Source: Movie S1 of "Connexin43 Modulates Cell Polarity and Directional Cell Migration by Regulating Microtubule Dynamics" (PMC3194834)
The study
The authors ask what the gap junction protein Cx43 does in cell polarity, directional migration and the microtubule cytoskeleton. They compare mouse embryonic fibroblasts (MEFs) from wildtype and Cx43 knockout embryos, and cells expressing altered Cx43 constructs, using scratch wounds, immunostaining and live imaging.

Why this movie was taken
It is an example from the live imaging of microtubules near the cell membrane. It shows a Cx43 knockout MEF transfected with tubulin-GFP (green, labels microtubules), plated on fibronectin-coated glass and imaged 24–48 hours after transfection at 37°C. Imaging is single-colour TIRF, which shows only the part of the cell close to the glass, with a 100x objective. There is one panel. The movie opens with a text card ("Microtubule activity at the cell membrane. Example 1") carrying a 5 µm scale bar. Images were captured at 2 frames per second (0.5 s apart) and play at 20 per second; no clock is visible in the frames supplied. No wildtype cell is shown for comparison.

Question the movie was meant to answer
How do individual microtubules behave over time near the cell membrane in a cell lacking Cx43?

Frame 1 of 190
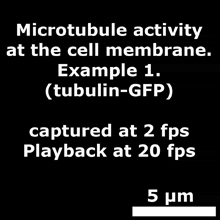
The system is the microtubule array at the edge of a fibroblast that lacks Cx43. Microtubules are hollow polymers of α/β-tubulin; in fibroblasts most have their minus ends anchored near the centrosome or Golgi, while their plus ends explore the periphery. A plus end grows while GTP-tubulin caps it, shrinks rapidly when the cap is lost (catastrophe), and may be rescued. At the cortex, tip-binding proteins such as EB1 and CLASP, together with membrane and adhesion partners, can pause or capture it, which helps to bias traffic and polarity toward one side of the cell. From other work, the Cx43 C-terminal tail binds tubulin, so Cx43 at the membrane could be one such partner.

This knockout cell therefore tests how plus ends behave without that contact, though with no wildtype cell beside it the movie cannot show what the loss changes. Tubulin-GFP joins the polymer along with native tubulin, and TIRF shows only filaments within roughly 100–200 nm of the glass, so a filament may fade by lifting away as well as by depolymerising.

The cell's state cannot be read yet: this frame is a title card, whose 5 µm bar implies a field about 13 µm wide, enough for only part of a fibroblast.

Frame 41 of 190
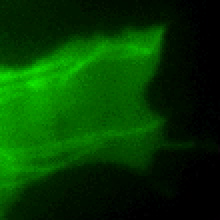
This Cx43-null fibroblast has sent a flattened process over the fibronectin, and its microtubules run mostly along the process's long axis, gathered near the two sides. Crowded filaments follow one flank toward a pointed corner. On the other side, a thinner filament or small bundle reaches almost to a second corner, so polymer can approach the membrane without Cx43. Beyond it lies a third, far corner, where the concave side membrane meets the distal edge.

The distal edge curves inward between the pointed and second corners, the shape expected when contractile cortex pulls between adhesions. The corners are therefore probably adhesion sites, which capture microtubules in other cells (PMC4995097), though no adhesion marker is shown here.

The middle of the process holds few resolvable filaments but an even haze, probably unpolymerised tubulin-GFP plus blurred polymer. A thin extension projects from the distal edge between the second and far corners. Its tubulin-GFP is clear for about 2 µm, with a fainter trace beyond. It may be a retraction fibre or filopodium, and its signal could be soluble tubulin or a microtubule.

With only one view of the cell so far, growth, pausing and catastrophe cannot yet be judged.

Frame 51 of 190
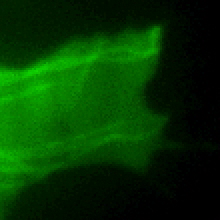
The microtubules are reshaping within about 5 s while the cell outline barely moves, so filament dynamics rather than protrusion account for most of the change. At the pointed corner, a filament that had stopped near the distal edge now turns and follows the membrane about 1 µm toward the tip. A plus end deflected by the cortex would do this, and roughly 0.2–0.3 µm/s fits fibroblast growth rates (PMC4962100), though existing polymer could have slid there. Behind it, an oblique filament swings until it crosses the crowded bundle steeply, probably dragged by motors or actin flow.

On the flank leading to the second corner, the filament that ran almost straight to that corner becomes kinked, and its distal part shifts sideways by roughly half a micrometre. This is probably buckling, from growth against the membrane, cortical flow or motor forces.

The bright end of the signal in the thin extension holds for about 3 s, then draws back by roughly 0.7 µm in 2 s. About 0.4 µm/s lies within the range for a shrinking microtubule, so catastrophe is likely, though lifting from the TIRF field is possible.

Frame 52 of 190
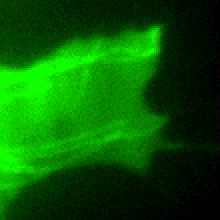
The microtubule array shows no clear growth or shrinkage over this half second. The signal rises together across the whole process and even in the empty background beyond the membrane. Tubulin cannot polymerise throughout a cell that fast, and the study's second knockout movie brightens at the same frame number, so this is almost certainly a change in display scaling. Brightness should not be compared across it.

Position is still informative. The corners and the inward-curving edge stay put, and the filament that turned along the membrane still runs to the pointed corner, so it has not undergone catastrophe. At fibroblast growth rates a plus end would advance only about 0.1–0.2 µm in this time, close to the resolution limit.

The filament toward the second corner looks less sharply kinked and its distal part is harder to follow. It may be relaxing or leaving the evanescent field, but one frame cannot settle this. The thin extension's outer part stays faint despite the general brightening, which supports a real local loss of signal earlier.

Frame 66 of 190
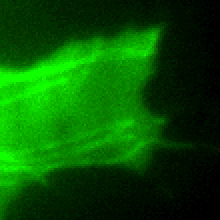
The microtubule contact with the second corner of this Cx43-null process is lost within the first second. The kinked filament's distal 2–3 µm disappears, leaving two plus ends stopped about 2 µm short of the corner for most of these 7 s. Shrinkage would need more than 2 µm/s, so that stretch probably lifted from the glass or broke at the kink. The corner itself stays in place.

Along the concave side membrane, a filament comes into view over about 3 µm within roughly a second, too fast for growth, so it probably settled into the TIRF field. In the last 1–2 s its distal part bends steeply and meets the base of the thin extension. Growth against the cortex could buckle it, though sliding is possible.

At the pointed corner, the filament along the membrane largely disappears within one to two seconds, leaving a bright end near where it had turned. Catastrophe would do this, but the speed also allows lifting. The adjacent edge draws in slightly.

A filament crossing to the flank beside the pointed corner sharpens, then fades. Signal in the thin extension lengthens slowly near the end, suggesting tubulin or polymer is re-entering it.

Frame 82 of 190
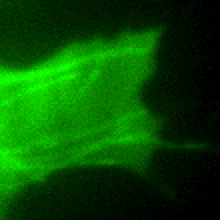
Stalled microtubules rearrange and resume growth in these 8 s. The filament lying along the concave side membrane kinks more sharply, then within about 1–2 s swings away and straightens into a gentle arch that spans to the base of the thin extension. A buckled filament releasing its load would do this. A new filament with a sharp end then grows along the vacated side membrane. Nearer the second corner, a plus end that had paused reaches the inward-curving edge, while the second corner draws back by about 0.4–0.5 µm in 1–2 s, some 10 s after losing its own filament.

Signal in the thin extension holds its end point for about 4 s, then advances roughly 0.6 µm in the next 3–4 s. This rate of about 0.15–0.2 µm/s and the defined end favour a growing microtubule over soluble tubulin.

At the pointed corner, a filament end stays near the distal edge, perhaps paused or captured without Cx43. Behind it, the filament crossing the crowded bundle curves into the interior and sharpens, then in the last 1 s its stretch next to the bundle disappears. Compression or actin flow may have bent it, but so rapid a loss suggests breakage or lifting.

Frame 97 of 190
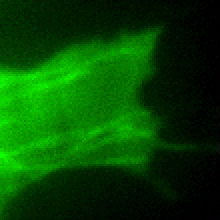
A microtubule in this Cx43-null process grows to the distal edge and stops there. Beside the concave side membrane, its end advances about 1.8 µm in roughly 5–6 s, then holds at the edge near the far corner for the last 1–2 s. About 0.3 µm/s, with the rear part in place, matches plus-end growth in fibroblasts (PMC4962100). The pause could mean contact or capture at the cortex, but it is too brief to show stabilisation.

In the thin extension, the signal's end creeps about 0.2 µm further outward for 3 s, then draws back by roughly 1.4 µm in 2 s, and a fainter end re-extends by about half a micrometre. About 0.7 µm/s is within the range for a shrinking microtubule, so catastrophe followed by partial rescue is a good reading, though lifting from the glass remains possible.

Along the pointed-corner flank, the outermost filaments blur and the inner ones become clearer, so the bundle has probably shifted inward or tilted in the TIRF field. The curved interior filament has gone from view, yet polymer still reaches toward the distal edge.

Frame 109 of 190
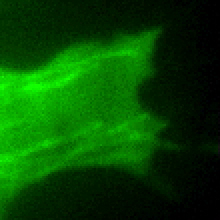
Microtubule contact with the distal edge of this Cx43-null cell proves temporary. The filament along the side membrane keeps its end near the far corner for about another 5 s, so it has paused for roughly 6–7 s in all, then becomes indistinct within the last second. Release and catastrophe could do this, but such rapid fading along the whole filament suggests lifting from the glass.

Nearer the inward-curving edge, another filament reaches the membrane early on. A pointed protrusion of about 0.5 µm then forms within about 1.5 s where the second corner had drawn back, and persists. Actin polymerisation probably drives it; a nearby microtubule might deliver membrane or signals there, but no filament is resolved inside it and one sequence cannot show cause.

In the thin extension, the signal's end withdraws about 1.3 µm over some 5 s. About 0.3 µm/s, close to shortening measured with GFP-tubulin in other cells (PMC3610906), makes this a likely shrinking microtubule. Toward the pointed corner, a filament stays within about 1 µm of the edge, while the bundle behind it sharpens, probably by bending or settling into the TIRF field.

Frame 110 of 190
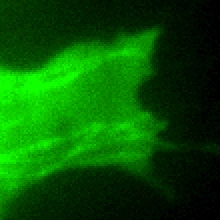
The microtubules show no resolvable net growth or shrinkage in this half second, but polymer becomes clearer again beside the concave side membrane. An oblique filament stands out over about 2–3 µm, and some signal persists near the far corner. A plus end growing at fibroblast rates could add only 0.1–0.2 µm, so this filament must already have been there. Its fading half a second earlier is therefore better explained by lifting than by catastrophe, and the pause at the edge may not have ended.

Tubulin-GFP brightens across the whole process and beyond it, in two steps that began in the previous frame. The second knockout movie brightens at the same frame numbers, so this is display scaling rather than polymer mass. The filament nearest the inward-curving edge becomes patchy and its end is hard to place, which cannot be read as shrinkage. The small pointed protrusion and the corners hold their positions, so the membrane is stable on this timescale. A faint second extension from the far corner is also easier to see, probably a retraction fibre.

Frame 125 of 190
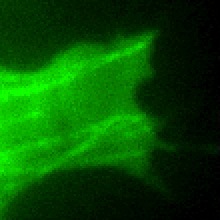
Plus ends regain the pointed and far corners of this Cx43-null process. At the pointed corner, the filament that had stopped with a blunt, deflected end holds for about 3 s. It then straightens toward the tip, advancing roughly 0.6 µm in 1–2 s, and stays there for the last 2–3 s. Resumed growth with release of the bend would explain this, although sliding or settling into the TIRF field could contribute.

Near the inward-curving edge, a filament arches along the membrane and curves toward the base of the thin extension, so the cortex seems to guide a tip rather than stop it. The small pointed protrusion shrinks away over the first 3–4 s while this filament remains, so nearby polymer does not suffice to maintain it.

Beside the side membrane, a filament fades and then reappears with its end near the far corner, which favours lifting, though regrowth remains possible. The bright segment in the thin extension keeps its length, so its shrinkage has paused.

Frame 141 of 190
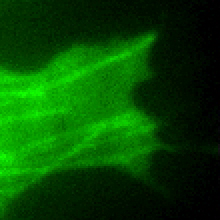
A plus end in the interior of this Cx43-null process grows for the whole 8 s with hardly a pause. Its end advances roughly 1.6 µm into the sparsely filled middle while its rear part keeps its place. That argues for polymerisation at about 0.2 µm/s rather than sliding, so the basic growth machinery works without Cx43.

At the pointed corner, a filament stays throughout, its longest stay there so far. In the second half its polymer signal extends into the extreme tip, as it becomes a nearly straight line and the bundle behind it thins. Growth into the tip, with corner capture probably at an adhesion, would explain this. The tip, which had been drawing in slowly, stops retracting.

Near the inward-curving edge, the arched filament holds until the last 2–3 s, then flattens so that its distal part points at the membrane, probably releasing bending stress. Beside the side membrane, polymer now lines up with the base of the thin extension, by growth or swinging. The concave edge draws in a further 0.1–0.2 µm, consistent with slow cortical contraction.

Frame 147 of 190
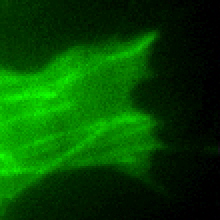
The pointed-corner microtubule now bends under load. Over these 3 s, its nearly straight distal part becomes S-shaped, with most of the change in the second half, while its end stays in the tip and moves outward by no more than about 0.2 µm, together with the membrane. Buckling would do this if the tip is held and polymer is added or pushed in from behind, although actin flow pulling the shaft sideways could too. Either way, the end stays in the corner despite the bending, which strengthens the case for its being held there, without Cx43.

In the interior, a thick filament or bundle advances about 0.7 µm, mostly in the last 1.5 s, consistent with growth. Its neighbour nearer the middle slows to about 0.1 µm/s. Near the inward-curving edge, the filament that had flattened bows again, so releasing its bend was temporary. Signal at the base of the thin extension shortens by about 0.3 µm, perhaps by shrinkage or lifting.

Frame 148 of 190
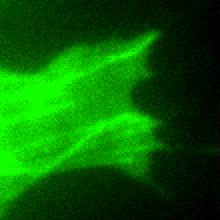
The microtubules of this Cx43-null process make no resolvable growth or shrinkage over this half second. Tubulin-GFP signal rises throughout the process and in the empty background, too fast and too widespread for polymerisation. The second knockout movie does the same at this frame number, so this is again display scaling.

The pointed-corner filament keeps its end in the tip and its S-shape, so the bend has outlasted the moment it formed. Its shaft can now be followed back into the crowded bundle, which suggests that a continuous filament or bundle bears the load. The arched filament near the inward-curving edge also stays bowed.

In the interior, the neighbour's end shows no resolvable advance, as expected at its slow rate. The thicker filament's end merges into saturated signal, so its growth can be neither confirmed nor excluded. A faint trace remains along the thin extension, probably soluble tubulin or out-of-focus polymer rather than regrowth.

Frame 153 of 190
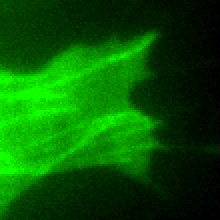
Bending and slow growth occupy the microtubules of this Cx43-null process over these 2.5 s. Near the inward-curving edge, the arched filament stays bowed, but its stretch along the membrane dims while its shaft just behind broadens and kinks more steeply. It may be a small bundle whose members are separating, with one tip shrinking or lifting from the glass. Tubulin-GFP signal falls across the whole process, so dimming alone cannot show depolymerisation.

The pointed-corner filament keeps its S-shape and its end in the tip, so this contact persists under an apparently stable bend, neither relaxing nor collapsing.

In the interior, the thicker filament's end emerges as the saturation clears, about 0.4–0.5 µm beyond where it was last resolved 3 s before, so it has kept growing at roughly 0.15 µm/s. Its neighbour advances about 0.2 µm, at about 0.1 µm/s. Growth slows similarly at the margin of other fibroblasts (PMC4962100).

A tiny spike sharpens on the pointed-corner flank, probably actin-driven, with no resolvable microtubule inside.

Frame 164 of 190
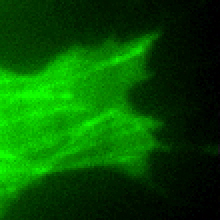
The arched microtubule near the inward-curving edge of this Cx43-null process loses its bow and its close contact with the membrane. Over the first 3 s its shaft straightens and its bright end draws back by about 1 µm, while a fainter stretch stays angled toward the small protrusion. Shrinkage of one member of a small bundle, at roughly 0.3 µm/s, would release the bend this way, though breakage or lifting from the glass is possible. By the end, two strands are distinguishable in the shaft region, which strengthens the bundle reading.

At the pointed corner, a filament keeps its end in the tip, but the sharpest bend shifts toward the tip and the shaft behind it dims. Further pushing from behind may be moving the buckle, so the end stays held while the load redistributes.

In the interior, the thicker filament gains about 0.3–0.4 µm and a bright spot appears near its end, probably overlapping polymer or better contact with the TIRF field. Its neighbour advances roughly 0.5 µm, consistent with slow continued growth.

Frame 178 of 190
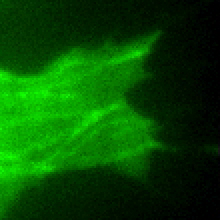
A plus end in this Cx43-null process regains the membrane within seconds of withdrawing. The formerly arched filament near the inward-curving edge extends by roughly 0.7 µm over the first 2.5 s, then keeps its end at the edge, where the membrane forms a sharp notch. Rescue and regrowth at about 0.3 µm/s fit, though sliding is possible. Once it is there, the shaft bows slightly, as if still pushed from behind, and its thickest stretch shifts toward the edge, perhaps a second microtubule growing alongside.

Beside the side membrane, a filament reaches the base of the thin extension, by growth or swinging over. The small protrusion blunts late even so, so polymer nearby again fails to sustain it.

At the pointed corner, the bright shaft now ends or kinks at the distal edge. The stretch in the tip dims within the first 2 s, then returns as a faint line, so holding there is becoming less certain.

In the interior, the neighbour filament holds at first, then its end recedes by roughly 0.7 µm over about 2 s and the rest fades to a trace, so shrinkage is likely, with lifting a contributor. The thicker filament creeps forward by 0.3–0.4 µm, at about 0.05 µm/s.

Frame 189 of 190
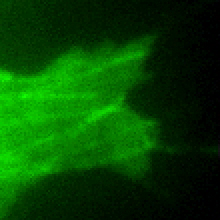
The thicker interior microtubule of this Cx43-null process speeds up after creeping slowly. Its end advances about 0.8 µm over the first 2.5 s, then 0.2–0.3 µm more. Roughly 0.3 µm/s followed by slowing fits plus-end growth, though some of the new length may be polymer settling into the TIRF field.

At the pointed corner, the faint strand in the tip is lost within 1–2 s and the tip draws in about 0.3 µm, while the bright shaft straightens and keeps its end at the distal edge. This suggests the tip was no longer holding that filament, and perhaps that losing it let the cortex contract.

The formerly arched filament stays at the edge, and its thickest stretch moves about 0.7 µm toward the membrane as its rear dims, by sliding or a second tip growing alongside. In the second half, its faint distal stretch turns up along the notch toward the pointed corner, so the cortex deflects it the opposite way from before.

Contacts with the membrane here form and persist for seconds without Cx43; whether Cx43 would prolong them needs wildtype cells.

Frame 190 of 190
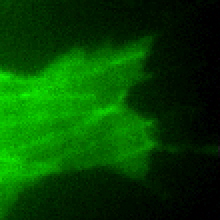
The microtubules of this Cx43-null process make no resolvable net growth or shrinkage in this last half second, as expected when a plus end can add only 0.1–0.2 µm. The thicker interior filament keeps its end in place, so its recent growth has slowed or paused, and the pointed-corner shaft still ends at the distal edge.

The one likely change is bending. The filament at the inward-curving edge lies flatter just behind the membrane, and its faint distal stretch, already deflected toward the pointed corner for a few seconds, follows the edge slightly further, with a dim gap at the bend. A tip steered by the cortex while its shaft is pushed from behind would do this, but one frame cannot exclude flicker. Polymer leading to the base of the thin extension looks sharper, probably from better contact with the TIRF field.

Over the whole movie, plus ends in this cell grow, pause, bend and regain the membrane without Cx43, but most contacts are temporary. Only wildtype cells could show whether Cx43 would stabilise them.

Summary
Microtubules carry traffic and polarity signals to a fibroblast's edge. Their plus ends search by growing, pausing and shrinking, while the actin cortex and adhesions stop, steer or hold them. This movie shows about 75 s of one Cx43-null process (20–94.5 s by frame number, after the title card). At 26 s a filament's contact with the second corner was lost within a second; that corner drew back some 10 s later. A filament in the thin extension grew, paused and grew again between about 31 and 43 s, then shrank quickly. From about 38 to 46 s another grew along the side membrane at 0.3 µm/s, then paused for 6–7 s at the distal edge near the far corner. From about 59 s a filament stayed at the pointed corner for over 20 s, becoming S-shaped by 73 s. That hold weakened by 83 s and was lost near 91 s. An interior filament grew at 0.2 µm/s between 62 and 70 s and then slowed, and another sped up near 89 s. At the concave distal edge, a bowed filament withdrew by about 79 s and was back at the membrane by 84 s. Meanwhile that edge retracted steadily by about 1.1 µm, probably through cortical contraction.

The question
Near the membrane of this Cx43-null cell, plus ends grow at roughly 0.15–0.3 µm/s, slow to 0.1 µm/s or less, pause, bend along the edge, withdraw at about 0.3–0.7 µm/s, and some return. These rates lie close to those reported for other fibroblasts, about 0.28 µm/s in the interior and 0.09 µm/s at the margin, with shrinkage near 0.6 µm/s (PMC4962100). Most contacts looked temporary, lasting seconds, though one corner contact lasted over 20 s. The movie answers the descriptive question partly. Frames 62–109 show growth, pause and shrinkage in the thin extension, 76–107 growth to the edge and a pause, 125–141 sustained interior growth, 117–153 deflection at the concave edge, 153–178 withdrawal and return, and 178–190 loss from the tip. The second knockout movie shows similar searching, with a filament reaching a pointed corner and then fading from it. Crowding and lifting out of the TIRF field make catastrophe and exact dwell times uncertain, and the brightness jumps are display scaling, shared by both knockout movies. It cannot show what losing Cx43 changes: there is no wildtype MEF, and the study's movies with Cx43-DsRed use a different cell line.

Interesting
1. The pointed tip draws in by about 0.5 µm early on, re-extends by about 0.2 µm as polymer fills it (137–149), holds, then draws in by about 0.3 µm as the strand is lost (180–185). Microtubule contact may locally restrain contraction, or retraction may dislodge the filament. The second corner fits less well: it withdrew about 10 s after losing its filament and briefly re-extended with no resolvable filament inside. The timing is moderately clear; the link is a guess. EB3 with a myosin reporter, and local microtubule depolymerisation, would test the order.

2. The filament at the concave edge bends toward the thin extension in frames 117–153. After withdrawing and returning, it is deflected toward the pointed corner from about 183. Steering may depend on which side of the retracting notch the tip lands, rather than on a fixed capture site. I am moderately confident of the switch, less of its cause. EB3 tracking on micropatterned concave edges would test it.

3. A microtubule seems to search the thin extension: it advances at about 0.15–0.2 µm/s, pauses for 4 s, advances again, shrinks 1.4 µm in 2 s, partly recovers and shrinks again (62–109). The extension itself persists after the bright signal has gone, so it does not need this filament in the short term. Confidence is moderate because soluble tubulin or lifting could contribute. EB3 with a membrane and actin marker would distinguish these.

